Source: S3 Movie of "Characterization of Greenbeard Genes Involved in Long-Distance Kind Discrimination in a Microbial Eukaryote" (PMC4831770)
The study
The authors ask how germinated asexual spores (germlings) of Neurospora crassa tell similar from different partners before cell fusion, and study the doc genes. Germlings can interact through specialised structures called conidial anastomosis tubes.

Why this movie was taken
It is part of the localisation work on DOC-1 in live germlings. A germling expressing DOC-1-GFP (green) is paired with one expressing SOFT-mCherry (red); SOFT is a scaffold protein of the cell wall integrity MAPK pathway. Left panel: apparently transmitted light (not labelled). Right panel: merged fluorescence of the same field. Spinning disk confocal, 100x objective. The printed clock runs from 00:00 to 50:00 min over 51 frames, so about 1 min per frame (the methods give 30 s between images for time-lapses in general). A scale bar is drawn, but its length is not stated for this movie; it is 10 µm in other movies and figures of the paper.

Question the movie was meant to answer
Where are DOC-1 and SOFT in the two germlings over time, and is there any relation between their timing?

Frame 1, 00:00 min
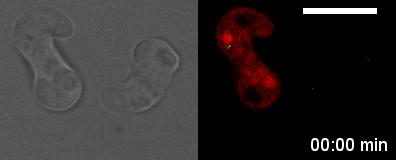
Two germlings of *Neurospora crassa*, each a germinated asexual spore, lie a few micrometres apart. Compatible germlings normally find each other by sending out conidial anastomosis tubes (CATs), which grow toward one another, touch and fuse, joining the cytoplasms. In earlier work on genetically alike partners, SOFT and the MAP kinase MAK-2 alternately gathered at the two facing tips in a cycle of about 8 min (PMC4238974), as if the cells took turns signalling and listening. This experiment asks whether DOC-1, part of the machinery that judges similarity at a distance, joins that rhythm, and in what phase relative to SOFT in the partner.

At the start, the cells are separate and no paired tip signal is established. SOFT-mCherry fills the cytoplasm of one germling. It is excluded from dark rounded compartments, which are probably nuclei, since SOFT was found absent from nuclei in other germlings (PMC4238974). Two brighter patches, one in the bend of the hooked end and one in the rounded end, coincide with compartments that look dark in transmitted light, so they are probably vacuoles holding mCherry rather than interaction sites. The other germling, presumably the DOC-1-GFP strain, has one end directed at its neighbour but shows almost no signal, so DOC-1 is not detectably concentrated there. The tiny GFP-channel speck in the SOFT cell is probably autofluorescence or noise, not evidence of transfer.

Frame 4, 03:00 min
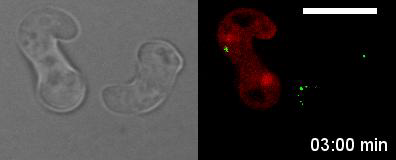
The two germlings are probably opening a first signalling episode, with DOC-1 and SOFT gathering on opposite tips together. The DOC-1-GFP germling was almost dark at the start; its facing tip shows a faint speck by 01:00 and a small cluster of puncta at 02:00 and 03:00. The recurrence at one place favours real recruitment, perhaps in a cortical complex or on vesicles. Single puncta elsewhere in the same cell could also be DOC-1, since DOC-1-GFP forms puncta along fusing hyphae in another movie of this study, but at this number they could be noise.

In the partner, SOFT brightens along the edge of the hook tip from 01:00 and outlines much of it by 02:00 to 03:00. In known pairs, SOFT on one tip coincides with MAK-2 on the other (PMC4238974), so this timing would suit DOC-1 sharing MAK-2's phase, though one episode shows no rhythm. The larger bright patches in the bend and rounded end change shape each minute. They are probably moving vacuoles that hold mCherry, or are passing through focus, rather than signalling SOFT.

Neither cell has visibly grown a CAT. The speck in the SOFT cell reappears in nearly the same region, making autofluorescence likelier than random noise.

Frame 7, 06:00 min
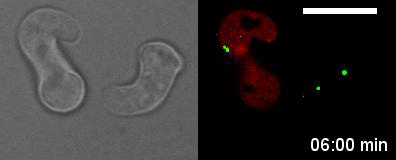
The germlings complete their first signalling episode: DOC-1 peaks at the facing tip and then leaves, and SOFT does the same on the opposite tip. At 04:00 the DOC-1 puncta form a short row along the tip, as expected of a patch under the membrane; fewer remain at 05:00 and barely a trace at 06:00. The tip was already out of focus at 04:00 while the puncta were bright, so defocus alone is a weak explanation. One further spot keeps its place on the flank just behind the tip from 04:00 to 06:00, so DOC-1 probably lingers on the cortex there. Large puncta deeper in the cell at 05:00 and 06:00 may be DOC-1 too, though a GFP-channel speck of similar size in the SOFT germling calls for caution.

In the partner, SOFT lines the tip of the hook as a thin crescent, sharpest at 04:00 and faded by 06:00, which marks the hook as the likely interaction site. DOC-1 and SOFT thus rise and decline together on opposite tips.

The hook tip begins to lengthen, by roughly half a micrometre since 03:00, probably the start of a CAT. The compact bright focus in the rounded end sits away from the edge, vanishes by 05:00 and is probably a vacuole.

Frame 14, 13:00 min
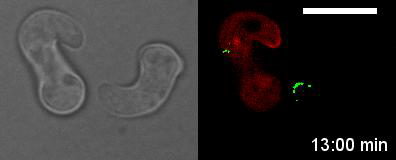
The two germlings are probably entering a second round of signalling at the same facing pair of tips. DOC-1 is virtually undetectable at its tip from 07:00 through 10:00, reappears as a speck at 11:00, and by 13:00 forms an arc along the tip edge, consistent with recruitment to the cortex under the membrane. SOFT returns to the partner's hook tip in step, faint at 11:00, clear at 12:00 and a sharp crescent at 13:00. The puncta deeper in the DOC-1 germling also disappear in the quiet minutes, so some of them may have been DOC-1 rather than noise.

The hook tip keeps lengthening, by well over half a micrometre since 06:00, including the minutes without recruitment, and the DOC-1 tip edges toward it. Both are probably growing CATs.

In known pairs SOFT at one tip coincides with MAK-2 at the other, and DOC-1 has been reported to move to tips together with MAK-2 (PMC13557503), so this timing suits DOC-1 sharing MAK-2's phase. MAK-2 is not labelled here, and two episodes about ten minutes apart are only suggestive. A patch in the rounded end brightens until 12:00 and then spreads out away from the cortex, so the hook remains the likely partner site.

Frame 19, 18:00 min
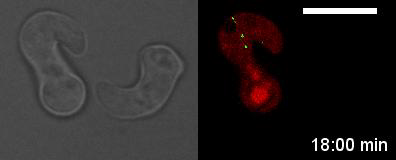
The germlings end their second signalling episode, with SOFT and DOC-1 leaving the opposite tips together. SOFT's cortical crescent is still distinct at 14:00, weak at 15:00 and reduced to a trace at 16:00. DOC-1's arc shortens over the same minutes, to about half its peak at 15:00, a faint speck at 16:00 and nothing at 18:00. The last patch lies on the side of the tip facing the hook, further support for the hook as partner site. A lone bright speck on a dark background is easier to detect than faint SOFT against bright cytoplasm, so DOC-1's slightly later trace is not evidence of a lag.

As the tip signal falls, bright puncta appear deeper in the DOC-1 germling at 14:00 and 16:00, one fainter at 17:00, and none at 18:00. They could be DOC-1 assembling away from the tip or carried back from it.

The hook tip has extended and curved toward the partner, as CAT growth continues while SOFT leaves the cortex.

A large bright mass also forms inside the rounded end. It overlies compartments that look dark in transmitted light and sits away from the edge, so it is probably one or more vacuoles holding mCherry rather than SOFT signalling there.

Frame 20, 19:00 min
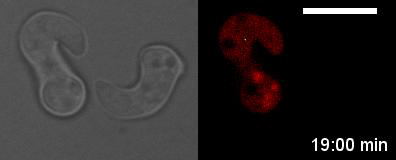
The germlings appear to be between signalling episodes: SOFT stays off the hook tip's cortex and DOC-1 is undetectable at the facing tip and deeper in its cell. Any growth in this minute is too small to judge.

The change is inside the SOFT germling's rounded end, where the large bright mass gives way to a compact focus at the neck, a smaller one near the edge facing the partner, and a diffuse patch deeper in. A minute is too short for much new synthesis. These foci still overlie compartments that look dark in transmitted light, so this is probably a cluster of mCherry-holding vacuoles shifting or separating. SOFT-free holes, probably nuclei, newly appear in the bend and rounded end, so a small focal shift could also contribute.

The edge focus lies close to the partner's tip, but without DOC-1 there it is not evidence of a new signalling site. The GFP-channel specks in the SOFT cell dwindle to one, as flickering autofluorescence or noise would.

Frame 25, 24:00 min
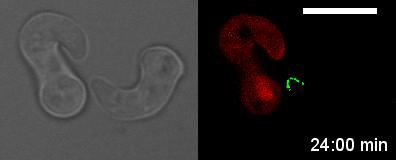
The germlings have entered a third signalling episode, and the recurrence now makes a rhythm credible. DOC-1 is undetectable at its tip through 20:00, appears as a speck at 21:00, and by 23:00 to 24:00 traces much of the tip edge as a beaded arc, as expected for cortical patches under the membrane. SOFT forms a crescent at the hook tip by 22:00, is sharpest at 23:00, and persists at 24:00. DOC-1 again appears roughly with SOFT on the opposite tip, within about a minute. Onsets near 1, 11 and 21 min suggest a cycle of about 10 min, near that reported for MAK-2 and SOFT.

Both tips have lengthened and the DOC-1 tip bends toward the hook, consistent with CATs homing on each other; a gap remains.

In the rounded end, the bright foci enlarge, merge and move inward without lining the cortex. At 21:00 and 22:00 two of them fit two adjoining dark compartments in transmitted light, which supports reading them as mCherry-holding vacuoles. They persist alongside the hook crescent, so they do not follow the tip.

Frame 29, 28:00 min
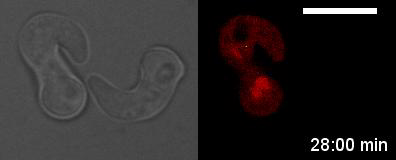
The third signalling episode ends with SOFT leaving the hook tip first, then DOC-1 leaving the tip opposite. SOFT's cortical crescent is barely discernible at 25:00 and gone by 26:00, while DOC-1's arc breaks into a few patches at 25:00 but keeps most of its signal, shrinks to two specks at 26:00 and is undetectable at 27:00 and 28:00. Fragmentation in place suggests that cortical clusters disassemble or detach, though the mechanism is not visible. The delay of about a minute is new, since the two faded together in the second episode, so it is not yet a feature of the cycle. DOC-1 puncta stay few inside the cell, one at 25:00 and a faint one at 26:00, and none are seen in the two quiet minutes.

Both tips edge forward and the DOC-1 tip turns further toward the hook, now lying close beside the partner's rounded end, so growth probably continues between recruitments. A gap remains.

In the rounded end, the bright mass, probably vacuolar, changes place nearly every minute and persists after both tips go dark. It appears independent of the tip cycle, and its brief approach to the DOC-1 tip at 26:00 is not evidence of signalling there.

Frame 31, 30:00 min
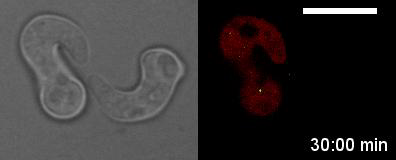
The germlings are probably just starting a fourth signalling episode. DOC-1 is undetectable at 29:00 but appears at 30:00 as a few faint specks at the tip facing the hook, much as the earlier episodes began. One weak frame could still be noise, but the place and timing fit: onsets near 1, 11, 21 and now 30 min keep the cycle close to 10 min. SOFT only faintly outlines the hook tip at 30:00, so the order of arrival cannot be read here.

In the SOFT germling's rounded end, the bright mass, probably vacuolar, condenses into one deeper focus at 29:00 and is gone by 30:00. The patch in the hook's bend has already vanished by 29:00, where a SOFT-free hole, probably a nucleus, appears. The focal plane shifts at 30:00, blurring the DOC-1 germling's tip, so the mass may have left focus rather than dispersed.

The GFP-channel specks still wander within the SOFT cell without following the tip cycle, and the tips remain apart, giving no sign of DOC-1 transfer.

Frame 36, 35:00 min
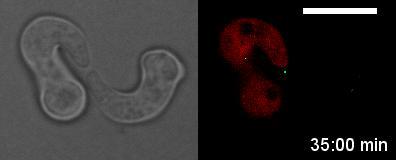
The germlings complete most of a fourth signalling episode, confirming the onset suspected at 30:00. DOC-1 is a bright, compact cluster at the tip facing the hook from 31:00 to 33:00, breaks into faint specks at 34:00 and is down to one at 35:00. SOFT brightens at the hook tip at 31:00, forms its sharpest crescent at 33:00, weakens at 34:00 and is nearly gone at 35:00. The two proteins again share a phase on opposite tips and decline together, so the delay seen in the third episode is not a consistent feature.

DOC-1 occupies a narrower and weaker zone than the earlier arcs. Signalling may focus as the tips converge, but the DOC-1 tip has also slipped out of focus, which could hide part of an arc. The tips are now almost touching, without visible fusion.

At 34:00, as the tip signal breaks up, several specks appear through the DOC-1 germling. They come when DOC-1 leaves the tip, as the puncta at 14:00 and 16:00 did, so they may be DOC-1 clusters, although the SOFT cell carries specks too. The bright mass in the rounded end stays absent, while a new bright patch forms in the hook's bend, probably another vacuole.

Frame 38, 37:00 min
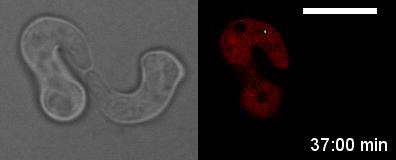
The germlings have gone quiet again between signalling episodes, just as their CATs appear to touch. DOC-1's last speck at the tip is gone by 36:00, and SOFT no longer forms a crescent at the hook tip, which is at most slightly brighter at 37:00. This keeps to the cycle so far, which would put the next recruitment near 40 min.

The bright rims of the two tips merge at 36:00 into a thin shared boundary, probably cell wall against cell wall, though a very narrow gap could go unresolved. SOFT-mCherry stays entirely in its own cell, so there is no sign that the cytoplasms have joined. Earlier work disagrees on whether SOFT gathers at contact: it has been reported to accumulate there (PMC13075794), while in another study only the MAK-2 scaffold HAM-5 was seen there and SOFT was not (PMC4238974). No SOFT build-up is visible here yet.

A single punctum deep in the DOC-1 cell at 36:00 lasts one frame; it could be a last DOC-1 cluster or noise. The bright patch in the hook's bend spreads out, while the SOFT-free hole in the rounded end, probably a nucleus, shifts toward the centre.

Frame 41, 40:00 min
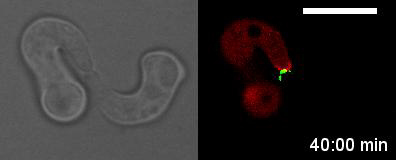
The germlings enter a fifth signalling episode on schedule, now with their tips apparently in contact. DOC-1 is absent at 38:00, returns as two specks at the tip at 39:00, and by 40:00 forms a bright patch at the contact that continues down one flank of the tip. SOFT is at most faint at the hook tip at 39:00 and a sharp crescent at 40:00. Onsets near 1, 11, 21, 30 and 39 min give a cycle of 9 to 10 min, so touching has not visibly stopped the rhythm.

Touching has not visibly stopped growth either: the hook tip moves forward by a few tenths of a micrometre from 37:00 to 40:00, so the tips may be pressing on or sliding over each other, or closing a last unresolved gap. DOC-1 and SOFT now lie back to back across the boundary. Their slight overlap is probably limited optical resolution or overlapping tips, since SOFT stays in its own cell and fusion is not evident. This could be a lasting contact-site build-up, or simply the next pulse; persistence would distinguish them.

A bright mass, probably vacuolar, reappears in the rounded end at 39:00, before the crescent sharpens, so it again ignores the tip cycle.

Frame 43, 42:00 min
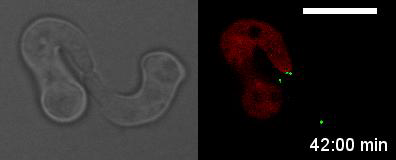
The germlings wind down their fifth signalling episode even though their tips remain in apparent contact, so the 40:00 build-up looks more like another pulse than a lasting contact-site assembly. SOFT's cortical crescent is still strong at 41:00 and clearly weaker at 42:00, where a thin remnant stays at the boundary. DOC-1's bright patch breaks into a row of puncta along the boundary, then shrinks to two specks there and one on the flank of the tip. The flank patch fades where it stood, which again suggests clusters disassembling or detaching locally. Both proteins have lost more than half of their peak by 42:00, so they decline together, as in the second and fourth episodes.

SOFT-mCherry still stops at the boundary, giving no sign of fusion. A punctum keeps its place for two frames near the DOC-1 cell's edge, away from the contact, and appears as the tip signal falls, so it is more likely a DOC-1 cluster than noise. The bright mass in the rounded end condenses and disappears, with no clear link to the tip cycle.

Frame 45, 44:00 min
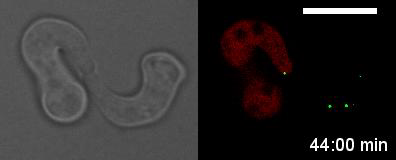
The fifth recruitment has nearly ended on both tips. Of DOC-1's three spots, the flank one is barely visible at 43:00 and only one, at the boundary, survives at 44:00. The hook tip is still slightly brighter at its end at 43:00, and by 44:00 no SOFT crescent can be told from the cytoplasm. DOC-1's last speck is easier to see on a dark background than a trace of SOFT is in a bright cell, so it is not good evidence that DOC-1 is released more slowly. Its overlap with the SOFT tip is more likely limited resolution or overlapping tips than transfer, as SOFT-mCherry still stops at the boundary and fusion is not evident.

DOC-1 has meanwhile probably gathered inside its own germling: several puncta appear there at 43:00, and two bright ones remain at 44:00, while the SOFT cell shows none. In earlier episodes too, puncta came while the tip was active or fading. In another movie of this study, DOC-1-GFP in fusing hyphae likewise forms many puncta along the cell that come and go together. The puncta could be vesicles leaving the tip or complexes assembling in place; they cannot be tracked at this interval.

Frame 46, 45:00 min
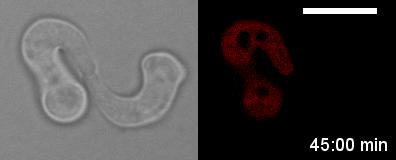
The germlings have ended their fifth signalling episode and are quiet again. DOC-1's last spot at the cell contact is gone, and SOFT still forms no crescent on the opposite cortex. DOC-1 was detectable for about six minutes this time, little longer than in earlier rounds, so contact does not seem to hold it in place. If the rhythm continues, the next recruitment should come near 48 to 49 min.

The bright puncta deeper in the DOC-1 germling also vanish within this minute. Their loss as the tip goes dark fits the earlier quiet minutes, which were almost free of them, and suggests that DOC-1 clusters across the cell disassemble together. In fusing hyphae of the same study, DOC-1 puncta also disappear all at once. Whether this DOC-1 came from the tip cannot be told.

In the SOFT germling, SOFT-free holes, probably nuclei, become sharper in the hook's bend and one appears in the rounded end. The focal plane may have shifted slightly, which could explain this and part of the loss of puncta. SOFT-mCherry remains confined to its own cell, so there is still no sign of fusion.

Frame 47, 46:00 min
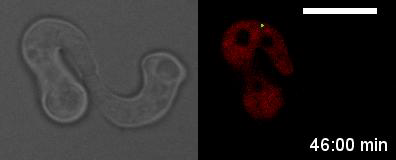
The germlings stay in the quiet phase between signalling episodes. DOC-1 is still undetectable at the cell contact and deeper in its cell, and SOFT is diffuse in the hook tip with no crescent at the cortex. This second quiet minute fits the earlier rhythm, in which both proteins leave the tips for several minutes before the next recruitment, still expected near 48 to 49 min. Contact alone is therefore not holding either protein at the boundary.

In the SOFT germling, the SOFT-free hole in the rounded end shrinks and now lies nearer the neck, while those in the bend shift slightly. These are probably nuclei, which can move in fungal cells, but a rounded compartment, probably a vacuole, also comes into view at the far end of the DOC-1 germling, so a small focal change probably contributes.

A single GFP-channel speck returns in the SOFT cell's bend, far from the contact. It resembles the earlier flickering specks and is probably autofluorescence or noise. SOFT-mCherry remains in its own cell, giving no sign of fusion.

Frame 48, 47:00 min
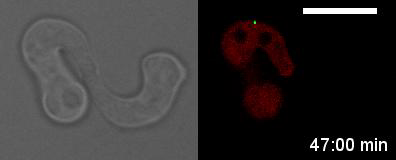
The germlings remain in the quiet phase for a third minute, perhaps with the first sign of its end. DOC-1 is still undetectable at the cell contact and in the rest of its cell. SOFT is slightly brighter through the end of the hook tip and along its outer edge, but too weakly to count as clear recruitment. A next episode at 48 to 49 min is still possible, and SOFT-mCherry remains confined to its own cell, with no sign of fusion.

Inside the SOFT germling, the SOFT-free hole near the neck disappears and SOFT becomes almost even across the rounded end, while the two in the bend, probably nuclei, persist but lose contrast. A rounded compartment, probably a vacuole, becomes distinct in transmitted light in the rounded end without a matching SOFT-free hole, which fits the idea that the holes are not vacuoles. The one at the DOC-1 germling's far end fades. Changes in both cells favour another small focal shift.

The GFP-channel speck stays in the bend, far from the contact, and probably remains autofluorescence or noise.

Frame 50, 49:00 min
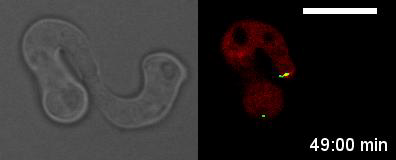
The germlings start a sixth signalling episode on schedule, so the rhythm is continuing through about 12 minutes of apparent contact. At 48:00 DOC-1 returns as a few specks along the boundary while SOFT already forms a strong crescent in the hook tip opposite. By 49:00 DOC-1 has merged into a bright, continuous streak, whereas SOFT's crescent is weaker beyond the overlap. Both are first clear within the same one-minute step, but SOFT peaks about a minute before DOC-1 this time. Onsets near 1, 11, 21, 30, 39 and 48 min support a 9 to 10 min cycle, with DOC-1 and SOFT nearly in phase on opposite tips.

The hook tip has kept creeping forward since contact and now reaches roughly half a micrometre past the DOC-1 streak. Their stronger overlap at 49:00 therefore probably reflects tips pressed together or overlapping in depth, as well as limited resolution. SOFT-mCherry still does not enter the body of the DOC-1 germling, so fusion is not evident.

A bright patch forms in the bend, away from the contact. The GFP-channel speck there disappears and another appears at the edge of the rounded end, again probably noise or autofluorescence.

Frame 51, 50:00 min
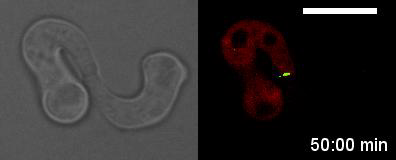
The germlings appear to be past the peak of their sixth signalling episode when the movie ends, with SOFT fading before DOC-1. SOFT no longer forms a distinct crescent in the hook tip, and its overlap with DOC-1 at the contact is weaker. DOC-1 remains bright there, but its continuous streak has split into a compact patch and a small separate speck, the kind of fragmentation that preceded loss in earlier rounds. Its full departure is not recorded. No puncta have appeared deeper in the DOC-1 germling so far in this round.

Across six episodes, DOC-1 and SOFT gather on opposite tips at about the same time, every 9 to 10 min. That fits DOC-1 sharing MAK-2's phase, although MAK-2 is unlabelled here. SOFT-mCherry still stops at the boundary, so fusion is not evident despite prolonged apparent contact.

The bright patch in the bend disperses as another forms in the rounded end, over a compartment that is dark in transmitted light and is probably a vacuole. A small focal shift may contribute, and these internal changes still show no clear link to the tip cycle.

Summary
Genetically similar *Neurospora* germlings home on one another with growing CATs. In earlier work, MAK-2 and SOFT alternated at each tip, so SOFT on one tip coincided with MAK-2 on the other. Here, DOC-1-GFP in one germling and SOFT-mCherry in its partner gathered at opposing tips in six episodes. DOC-1 onsets fell near 1, 11, 21, 30, 39 and 48 min, a cycle of 9 to 10 min. DOC-1 formed beaded arcs or patches at the tip edge, probably cortical, and disappeared between episodes. SOFT stayed abundant in the cytoplasm but formed a crescent at the hook tip in each episode. The hook tip lengthened from about 3 min at roughly 0.1 µm per minute (taking the bar as 10 µm), through pulses and pauses, and both tips curved toward each other. They seemed to touch by 36 min, yet pulses came at 39 and 48 min and the hook crept on. SOFT-mCherry never visibly entered the body of the DOC-1 germling, so fusion was not evident by 50 min, when the sixth episode was still ending.

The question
The movie answers location clearly and timing partly. DOC-1 gathers intermittently at the tip facing the partner, while SOFT is cytoplasmic and intermittently lines the opposite tip. The two are in phase across the cells: their tip signals correlate best with no delay (r about 0.7), both present at 04:00, 13:00, 23:00, 33:00, 40:00 and 48:00, both absent or nearly so at 19:00, 28:00, 37:00 and 45:00. SOFT fell about a minute before DOC-1 in episodes three and six but not in two, four or five, so there is no fixed lag. Given the known alternation, and a report that DOC-1 moves with MAK-2 (PMC13557503), DOC-1 probably alternates with SOFT within one cell, but each germling carries only one label and MAK-2 is unlabelled. One-minute sampling cannot resolve which arrives first, and this is a single pair.

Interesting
1. The rhythm outlasts apparent contact by about 14 min, and the hook tip advances by perhaps 0.7 µm in that time. Touch alone may not end signalling or growth, or the tips may slide over each other without a firm contact. Another fusion protein, EOP-1, also keeps oscillating after contact (PMC13075794). The pulses are clear, the contact less so. Membrane and wall dyes, with a cytoplasmic-mixing assay and longer imaging, would test this.

2. The DOC-1 tip lay beside the partner's rounded end at 19:00, yet turned to the hook tip. The hook may be the active source of attractant. The turn is clear, the cause a guess. Local markers of polarity and secretion, or laser damage to the hook tip, could show whether it directs the turn.

3. Puncta deeper in the DOC-1 germling also follow the cycle: they appear in 19 of 33 minutes with DOC-1 at the tip but only 2 of 18 without, and the specks in the SOFT cell do not follow it. DOC-1 may cluster across the cell, not only at the tip, as it does in fusing hyphae of the same study, where puncta come and go about every 11 min. Confidence is moderate, because the puncta are few and autofluorescence occurs. Faster imaging in depth, with an unlabelled control, would test this.

